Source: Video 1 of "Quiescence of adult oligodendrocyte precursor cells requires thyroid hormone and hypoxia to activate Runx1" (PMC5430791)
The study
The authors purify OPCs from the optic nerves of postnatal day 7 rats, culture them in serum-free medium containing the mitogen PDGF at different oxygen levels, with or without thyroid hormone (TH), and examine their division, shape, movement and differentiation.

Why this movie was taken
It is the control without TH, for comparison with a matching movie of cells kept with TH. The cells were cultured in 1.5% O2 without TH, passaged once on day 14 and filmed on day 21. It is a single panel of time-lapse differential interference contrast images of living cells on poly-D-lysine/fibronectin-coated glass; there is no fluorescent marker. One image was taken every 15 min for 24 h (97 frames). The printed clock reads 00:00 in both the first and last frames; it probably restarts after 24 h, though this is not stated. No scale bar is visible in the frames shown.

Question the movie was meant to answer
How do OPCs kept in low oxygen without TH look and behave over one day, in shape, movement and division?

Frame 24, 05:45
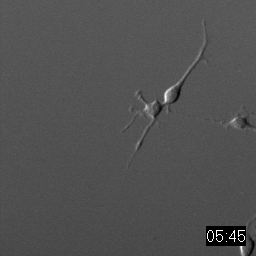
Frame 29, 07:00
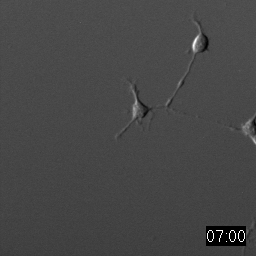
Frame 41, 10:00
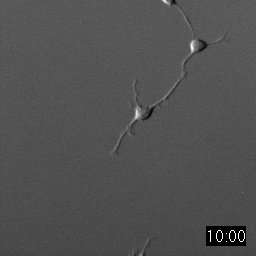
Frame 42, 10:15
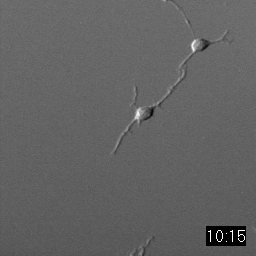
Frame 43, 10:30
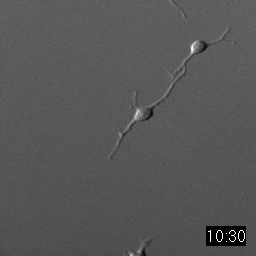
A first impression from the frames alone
A neighbour's process occupies the mitotic cell's tail path almost as the tail is lost, keeping its curve. Frames: at 07:30 a thick tail with swellings runs from the rounding mother to beside the partner. At 08:00 only a faint strand joins the sphere, while the partner has a process along the same curved route. By 08:45 that process is thicker, ends freely and clearly belongs to the partner. Inference: 15-30 min seems short for fresh growth over this length. The partner may already have lain along the tail, been guided by residual fibres, or kept or taken up a severed piece of tail. The last would be a transfer of membrane or cytoplasm between precursors at mitosis, which the background does not predict. DIC cannot separate two bundled processes.

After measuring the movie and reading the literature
Neighbour's arm remains where dividing cell's tail was
In one event, as a brain precursor cell rounded up to divide and lost its tail, a thin arm joined to its neighbour was left on the same curved path; the neighbour probably followed the tail it was touching, but the movie cannot tell this from a piece of the tail being left behind and kept.

The test that would decide ownership, separate membrane labels for the two cells, does not exist for this movie, so the cause stays untested. What can be counted is one event: 1 of 1 division in which the mother's tail touched a neighbour.

That event is real. Between 07:45 and 08:00 the rounding precursor loses both processes. The upper tail and the opposite process fall close to background, but the lower path, from the partner to about 30 px beyond an old kink, stays visible. At 08:15 it ends freely, then thickens, grows hairs and looks like a process of the partner. A fixed speck excludes drift. By contrast, 3 of 3 mitotic processes without a neighbour, 1 here and 2 at the later division, fell to about background within 15 min.

Part of the strand was not new. A thin strand joined the partner to the kink for about an hour, and hairy projections lay at the tail's end from 06:15. Beyond the kink the evidence is divided. The first reader thought growth too slow; one daughter process later filled about 24 px in one frame along faint fibres, but the partner's other process never exceeded 13 px in 19 intervals. A hidden full-thickness process is unlikely, because signal at y 79-90 was 280 before and 394 after the tail was lost.

Some measurements go against ordinary following. The lower path kept 81% of its summed signal while the upper tail kept 21%; the swelling vanished while its neighbouring stretch gained; and the distal swelling did not retreat steadily towards the mother (52, 49, 52, 44, 45 px). All fit a piece of tail left behind. I therefore put following or bundling at about 70% and a retained tail at about 20%, a little higher than before these measurements.

Following still leads because the partner already touched the path, its later behaviour needs nothing more, two strands of these cells run side by side later (frames 42-44), and a short partner process also lay on the other tail's line when it withdrew without mitosis (1 loose parallel).

The source paper cites the movie only for motility and proliferation; Figure 3 and Supplementary Figure S1 show no such contact. Mitotic retraction fibres, zippering axons and uptake of migrasomes are known. What is left as new is a single OPC example. Videos 2-4 offered no test in the sampled frames.

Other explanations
1. Severed distal tail kept by the partner (about 20%). For: same kink; 81% of the lower signal left against 21% of the upper; swelling lost while the stretch beside it gains, as if its content spread; 3 of 3 unaccompanied mitotic processes (1 at the first division, 2 at the second) fell to about background in 15 min, so something kept this one. Against: no label, and contact with or growth of a partner process explains the same; later thickening and hairs are partner behaviour. No test here can separate them.
2. Fresh growth in 07:45-08:00 (counted in the 70%). For: 1 daughter process at the second division went from 11/5/4/5 to 65/33/43/30 over about 24 px in one frame (70 to 71), along a path with faint fibres. Against: that was a daughter, not a neighbour; the partner's other long process moved a median 4.5 and at most 13 px over 19 intervals, against about 30 px needed; the tip then nearly stops.
3. Thin process already in place (counted in the 70%). Against: it adds no measurable thickness beyond the kink.
4. Artefact of drift, focus or display (about 3%): fixed speck, background subtracted.
5. Other, including a remnant of the third cell, whose thin strand met the kink until frame 29 (about 7%).

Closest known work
Nearest opened: PMC7614879 (in part): retraction fibres left at mitotic rounding keep a memory of interphase shape and can be severed. Same event in the mother; a neighbour on the path is not described in the passages read.
PMC5478281 (in part): axon shafts adhere, zipper and unzip; shared path, but axons and no mitosis.
PMC11473597 (in part): migrasomes on retraction fibres of migrating cells can be engulfed by neighbours or mark paths; precedent for transfer, but vesicles, not a tail at mitosis.
PMC1481529 (in part): time-lapse of dividing OPC clones for kinetics; nothing on this in the passages read.
PMC6781437 (abstract): Eph/ephrin trogocytosis. PMC5290330 (abstract): basal process retracted at division and regrown by daughters.
Left as new: one OPC example of a neighbour's process on a mitotic tail's path. None found in ten searches, which cover titles and abstracts only.

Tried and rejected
Looked for a thickness step or double contour of a bundled partner process before rounding: none beyond the kink. Earlier claim that the mother's swellings moved steadily towards her: dropped after measuring from her end (52, 49, 52, 44, 45 px). Claim that growth is too fast for these cells: not clearly so, one daughter at about 24 px per frame. NE tip tracking before frame 35 failed; profile ends used. The two 'before' thickness comparisons use traced centre lines and 1 px sampling, so small differences are not decisive. No scale bar; no contact division in Videos 2-4.

